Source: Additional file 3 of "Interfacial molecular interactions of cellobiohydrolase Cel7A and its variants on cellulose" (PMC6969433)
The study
The authors use single-molecule total internal reflection fluorescence microscopy (TIRFM) to measure how long the fungal cellulase Cel7A of Trichoderma reesei stays bound to cellulose. They compare wild type with a catalytically deficient mutant (E212Q), each intact or cut down to its catalytic domain ("core", without linker and cellulose-binding module).

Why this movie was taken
It is one of three example recordings of the wild-type core. Purified enzyme labelled with the red dye Cy5 is in oxygen-scavenging buffer over acid-treated algal cellulose fibrils, settled on hydrophobic glass passivated with BSA. Only Cy5 is imaged: bright spots are labelled enzymes within about 100 nm of the glass; the cellulose itself is not shown. A spot can vanish by unbinding or by dye bleaching. Single panel, 66 × 66 µm (about 0.22 µm per pixel), recorded at 1 frame per second, playback 20 frames per second; no printed clock or scale bar. The file has 2500 frames.

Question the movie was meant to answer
Where on the surface does the enzyme without its binding module appear, how are the spots arranged, and how long do they stay?

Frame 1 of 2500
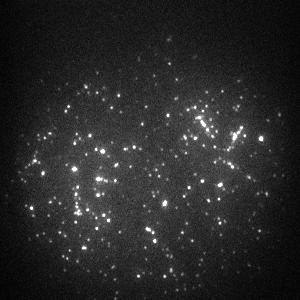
Cel7A's catalytic domain is a cellulose-degrading machine built around a tunnel. From other work, it threads a single cellulose chain, mainly from the reducing end, cuts off cellobiose units and slides forward a few nanometres per second without letting go. In the intact enzyme, a linker and a binding module add a second grip on the crystal's surface. This core lacks both, so it must hold cellulose through the catalytic domain alone, by its tunnel or by weaker surface contacts. The experiment asks where that is enough to capture an enzyme, and for how long.

The recording opens with many Cy5-labelled cores already bound, each held still long enough to form a sharp spot. Some line up in beaded rows several micrometres long, including a steep row in the close-up and denser ones on the opposite side of the field, as expected if several enzymes share one unseen fibril. Many others sit alone, perhaps on short fibrils or stuck to imperfectly passivated glass. The brightest spots probably hold several enzymes or dyes closer together than the optics can separate. Sparse spots at the margins partly reflect weaker illumination. One frame cannot tell threaded enzymes from loosely adsorbed ones, or show how long any has been bound.

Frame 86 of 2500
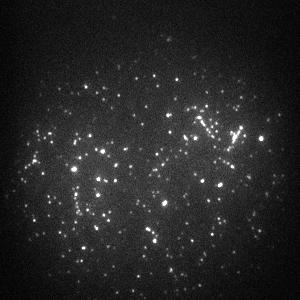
Cel7A cores are exchanging with solution while the binding sites stay put. If each recorded frame is repeated about five times, this interval is roughly 17 s. Several enzymes, including a bright one at the left margin, vanish by unbinding or bleaching, while others appear where nothing was visible, which must be new binding or enzyme entering the evanescent field. One spot flared and was gone by the next sampled moment, probably a brief, unproductive contact.

The steep row keeps its position while its lower end dims, so some members have been lost and the fibril probably has not moved. Midway, newcomers extended an arc between two bright spots, then partly left; a faint diagonal row has also emerged near the centre. Both suggest unseen fibrils capturing cores without a binding module. The brightest spots persist, consistent with clusters or stuck enzyme. No sliding is visible, but a few nanometres per second would cover less than one pixel here, so stationary enzymes could still be processive.

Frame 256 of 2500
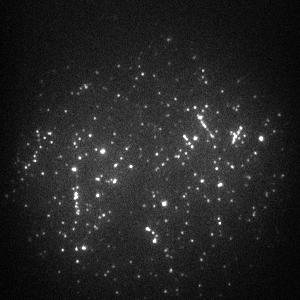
Cel7A cores keep turning over on the same tracks, and over these roughly 34 s fresh arrivals reveal more of those tracks. The faint central diagonal row keeps its line while members flicker and new ones land at previously dark points along it, and it now reaches the bright pair at its upper end. Bleaching only removes spots and a blinking dye relights only its own point, so arrivals at new points support capture of several cores by one unseen fibril, without a binding module. A line toward the right margin, sloping the same way, gains beads at about 29 s and is probably another fibril.

In the dense row above the pair, gaps have filled into an almost continuous line while several flanking enzymes vanished. The steep row at left gains a bright core in its upper part within about 4 s, and this core stays, so the row is not simply losing enzymes.

Not every bright spot is permanent: one left of the dense row vanished after about 8 s of the interval, and another beside the steep row, at the near end of a short row, dimmed, probably losing some of several dyes. The bright spot capping the steep row did not change. A lasting spot could be one long stay or a reoccupied site.

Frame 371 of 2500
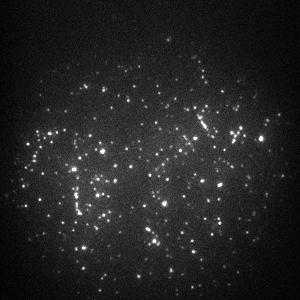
Cel7A cores flicker and exchange along fixed sites over these roughly 23 s, with lasting losses in some places and gains in others. At the upper end of the central diagonal row, one of the bright pair drops by about a third within seconds, recovers, then dims again, while its partner stays steady. Several labelled enzymes probably share that spot, and its recovery means the dimming was not all permanent loss.

Such recovery is common. Of the spots that vanished up to the start of this interval, about half were lit again at the same point within 15 s, against about 3% expected by chance. Rebinding at one site would do this, but Cy5 also enters reversible dark states in some buffers (PMC9884076), so much apparent exchange may be dye blinking.

The diagonal row stays lined by faint cores throughout, which strengthens the case for a fibril there. The cross-shaped cluster thins abruptly in the last 10 s, whereas the steep row at left brightens toward its foot.

The proposed parallel line toward the right margin loses one bead for good while another flickers, so its assignment stays tentative. The brightest isolated spots barely changed, which fits stuck clusters better than single exchanging enzymes.

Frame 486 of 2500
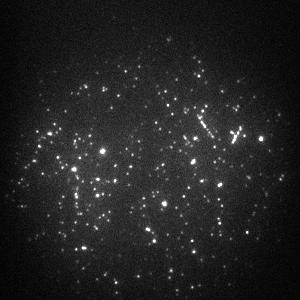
Besides single-enzyme exchange, a preformed cluster carrying many dyes settles from solution during these roughly 23 s. A faint haze near the centre becomes an intense blurred glow at about 81 s, jumps about 6 µm in the next second toward the upper end of the central diagonal row, and is lost from view for about 3 s. A diffuse glow then appears nearby, and one second later a compact, very bright spot occupies that place and stays put. The likely sequence is one particle drifting in and out of focus above the glass, then sticking, although the gap leaves its identity inferred. It is probably aggregated cores or a loose cellulose fragment coated with them. This arrival supports reading some bright, persistent spots as clusters; counting them as single enzymes would distort dwell times.

Individual cores keep exchanging elsewhere. The cross-shaped cluster, thinned earlier, partly refills along one arm into an almost continuous line, by new capture or by dyes recovering. The dense row is now beaded farther toward its lower end. Meanwhile the steep left row loses signal at its foot, and the central diagonal thins when two of its middle members leave near 92 s. Occupancy changes while the tracks stay fixed.

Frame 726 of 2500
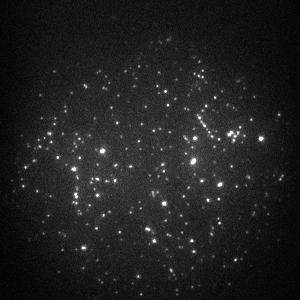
Cel7A cores keep exchanging on fixed tracks over these roughly 48 s, and the tracks differ in how well they hold them. In the cross-shaped cluster, the arm that had refilled into a near-continuous line soon breaks up into separate enzymes, with only partial recovery. In the last second or two, one edge brightens abruptly, probably from several labelled cores landing close together or a small aggregate sticking. In the dense row, individual beads flicker at fixed points while others shine throughout; same-site rebinding or dye blinking would both do this, so the row's waxing and waning is weak evidence of fresh capture.

Left of centre, a short row branching beside the steep row gains a flickering member at one end while its far end stays occupied, making another fibril plausible. Next to the steep row, one core appears at full brightness and vanishes after about 15 s, a stay too short to rule out bleaching but far briefer than the brightest spots, which all persist. Other single, dim spots have shone at one point through the whole interval, so a long stay does not require a cluster. No net sliding is resolved.

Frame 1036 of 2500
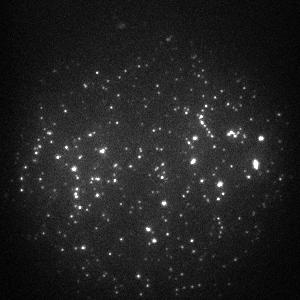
Cel7A cores keep exchanging one by one over these roughly 62 s, while two more preloaded particles land. A blurred glow appears in the dimly lit upper margin at about 157 s, and some 5 s later a faint, fixed spot remains about 5 µm from it, probably the same particle held there. At about 195 s a very bright, elongated spot, about 2 µm long, appears below the isolated bright spot near the right margin, reaches full brightness within a second and keeps its place and shape. Single cores could hardly build that brightness so quickly, so it is probably an aggregate or a cellulose fragment already coated with enzyme.

In the lower right, a short column already held cores at its upper end; one flickers back just below them, another lands lower still at about 156 s, and a fifth extends the line at the end. Successive captures along one line make another fibril plausible. The dense row stays occupied while its beads flicker, and its upper end gains signal late at a bend, perhaps where two fibrils meet. Several cores also gather in a small group near the centre, and a few line up near the lower margin, too recently to call a track. No sliding is resolved.

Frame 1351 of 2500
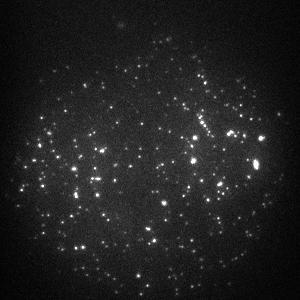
Cel7A cores fill and empty one short track while single cores nearby settle for longer stays, so residence varies widely over these roughly 63 s. In the short row beside the steep row, cores bridge the gap to its far end, make a nearly continuous line by mid-interval, then leave that stretch within about 10 s while both ends stay occupied. Fresh occupation of a previously dark gap strengthens the case for a fibril; its ends may hold tighter sites or several enzymes.

Just above this row, a core already present but flickering becomes steadily bright early in the interval and stays so to the end, about 58 s. A core without its binding module can therefore apparently stay a minute or more, perhaps by threading a chain, although replacement or nonspecific sticking would look the same.

The steep row dims toward its foot, and farther right a bright spot near the upper left of centre fades gradually without vanishing, as expected if a multi-dye cluster loses members. The central group and lower-margin line thin, leaving their status as fibrils unsettled. The elongated particle keeps its shape, consistent with firm attachment.

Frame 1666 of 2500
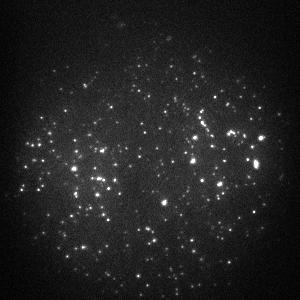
Cel7A cores keep binding and leaving in place over these roughly 63 s, and the gap in the short row left of centre is being reoccupied piecemeal. One core sits beside the row's far end for about 3 s; at about 324 s another lands against the opposite side and stays. Captures at different points along one line fit a fibril with several binding sites better than one enzyme sliding across.

Near the upper centre, a core settles close to a flickering neighbour, and a bright third joins, vanishes after only about 5 s, then is followed by another slightly farther along. This may be a short fibril, though so few arrivals could align by chance. Below them, one core lands at about 284 s and holds the same spot for the remaining 49 s, again allowing long retention without a binding module, unless it is stuck or replaced.

The dense row stays occupied as its beads flicker, but its bright upper member drops sharply at about 278 s and does not recover, probably losing one of several dyes. The lower-right column keeps its line while its members change. Late on, the core between the bright central pair drops abruptly to a fainter level, while that pair and the elongated particle persist.

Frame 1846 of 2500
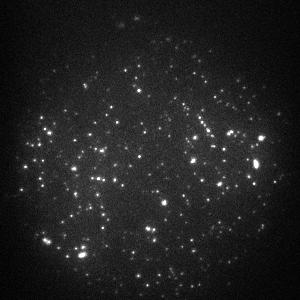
Two bright particles and a fainter one, probably all carrying many labelled enzymes, arrive in this interval of roughly 36 s, while single Cel7A cores keep exchanging. The first lands beside a few cores in the lower left about 5 s into the interval and stays put near full brightness for the remaining 31 s. A faint spot appears at the upper margin at about 362 s. A double-lobed particle, about 2 µm long, lands farther toward the left margin only in the last 5 s, so its persistence is unknown. Such abrupt gains fit aggregates or enzyme-coated cellulose fragments better than cores gathering one by one.

The dense row brightens toward its lower end, becoming nearly continuous before resolving into evenly spaced beads, consistent with repeated capture along one fibril. Beyond the far end of the short row, one core appears early and remains about 30 s, while two nearby cores vanish within about 6 s. Below it, an arch of cores keeps its outline mainly because its principal members stay lit throughout; a few briefer ones come and go between them. It may mark bent or crossing fibrils. No sliding is resolved.

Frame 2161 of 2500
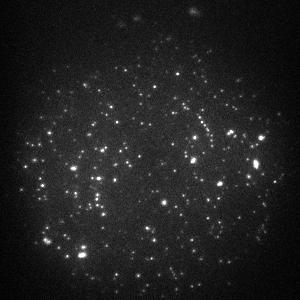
Cel7A cores go on exchanging over these roughly 63 s, and at the very end one capture closes a gap in a line of cores above the right limb of the arch. The cores above and below that gap had been there for a minute or more, flickering in place; the newcomer lands at about 431 s and makes the three look like one short row. A fibril continuing upward would explain this, though one arrival is little evidence. The left limb dips in brightness at the same moment, within the range of its usual flicker.

The dense row first becomes nearly continuous, then ends as fainter, well-separated cores curving at its lower end, perhaps following a bent fibril.

Residence still varies. In the gap above the short row, a small diagonal group gathers mid-interval and mostly leaves within about 10 s. Closer to that row, a core settles beside a neighbour and both remain for at least about 50 s, with brief dark gaps.

The double-lobed particle has now stayed throughout, supporting firm attachment. A blurred glow appears at the upper margin within one second at about 427 s and then holds its place and brightness, so it is probably another enzyme-laden particle, already held but imaged poorly at the field's edge. No sliding is resolved.

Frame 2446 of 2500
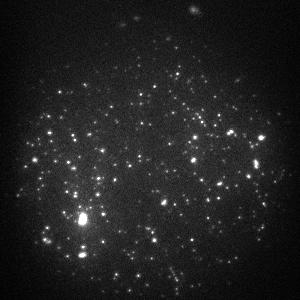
Cel7A cores keep exchanging over these roughly 57 s, and the largest enzyme-laden particle so far lands in the very last second. It is absent one exposure earlier, then fills a patch at the foot of the arch, about 2 by 3 µm and ringed by glow. Individual recruitment could not build this in a second, so it is probably an aggregate or coated cellulose fragment; whether it stays is unknown.

The short row above the right limb of the arch loses one core within about 5 s and the newest after about 33 s, while its uppermost member stays, so that fibril remains uncertain. The short line near the lower margin stays occupied and gains a bead at its lower end early on, strengthening its case. The dense row brightens late, then its lower part empties in two steps.

Above the steep row, a core arrives at about 457 s beside one that was already flickering there and remains for about 32 s, again allowing long retention without a binding module.

The glow at the upper margin stays blurred but fixed, so it is more likely a held particle than one still settling. No sliding is resolved.

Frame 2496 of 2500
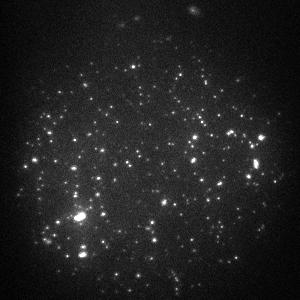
The large enzyme-laden particle finishes attaching over these last 10 s or so. It first pivots, its long axis swinging through about 50° and its centre shifting by about 0.8 µm within 2 s, then essentially holds that pose to the end. It was probably tethered at one point and then gained further contacts with glass or cellulose, whereas cores arriving one by one would not rotate the whole outline.

Single Cel7A cores still exchange around it. Above the steep row, a bright core leaves within about 3 s, while one near the upper centre arrives in the first 2 s, stays about 8 s and is gone at the last moment. Near the centre, one member of a close pair fades for a second and returns, either rebinding at that site or dye blinking. The dense row keeps its upper beads and a lowermost one, but the stretch between them stays empty; the lower-margin line persists.

The core thus still reaches recurring tracks without its binding module, but spot lifetimes mix unbinding, bleaching, blinking, replacement and sticking. No sliding is resolved.

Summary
Cel7A's catalytic domain binds cellulose through a tunnel that, from other work, threads and cuts a single chain processively. Here cores lacking the binding module arrived, stayed still and disappeared along fixed lines, probably unseen fibrils. Times use one exposure per five file frames.

At the start, many cores were already bound, some in beaded rows. A faint central diagonal row filled by about 51 s and thinned near 92 s. The dense row kept its course to the end (about 499 s) with some long-lived members. The cross-shaped cluster and the foot of the steep row lost most of their cores by about 200 s. The number of visible spots hardly changed (roughly 250–270).

Large particles, probably aggregates or enzyme-coated fragments, accumulated alongside this exchange: near the centre at 87 s, toward the right margin at 195 s, two at lower left at 338 and 364 s, fainter ones at the upper margin, and the largest at 489 s, which pivoted before holding still. No sliding was resolved: nearly all spots lasting a minute or more stayed within about 0.2 µm. Quantum-dot-labelled Cel7A in other work mostly bound statically, with runs averaging only 39 nm (PMC8390518), which would be hard to see here.

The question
Partly answered. The core appears both in rows several micrometres long and as scattered single spots. Cores landing at new points along a row show best that capture recurs on fixed tracks, so the binding module is not essential for reaching them. Without a cellulose image, however, the tracks remain inferred, and scattered spots could be on short fibrils or glass.

Apparent stays ranged from a second or two to several minutes. Among clear spots that appeared in the first half, allowing brief dark gaps, the median was about 17 s, about a third lasted at least 50 s and about a fifth at least 100 s; some spots shone throughout. Bleaching shortens these figures, while blinking can split or join them and replacement and sticking lengthen them, so they are not unbinding times. The module's effect cannot be judged from this movie; elsewhere its loss slowed binding but changed the off-rate less than twofold (PMC13315674).

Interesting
1. Some tracks lose occupancy. The steep row's foot, the cross and the dense row all dim while spot numbers across the field hold. Digestion need not be the cause: rows also fade in the study's recordings of catalytically deficient E212Q core (to about 30–60% of their starting signal) and intact wild type. Bleached or stalled enzymes blocking sites, or bleaching of a slowly exchanging initial population, would explain it. Confidence in the fading is high, in its cause low. Test: interrupt illumination, then compare recovery with and without fresh enzyme.

2. Much apparent exchange happens at one point. About 60% of vanished spots were lit again at the same place within 15 s, against under 10% at nearby control points, and E212Q core does the same. Dye blinking or same-site rebinding would both do this, so tunnel catalysis is not required. Test: vary laser power; blinking should change with it, binding should not.

3. The largest particle pivoted by about 50° before stopping, suggesting one tether followed by further contacts. The rotation is fairly certain, but whether enzyme, cellulose or glass made the contacts is unknown. Test: faster two-colour imaging and enzyme cleared of aggregates.

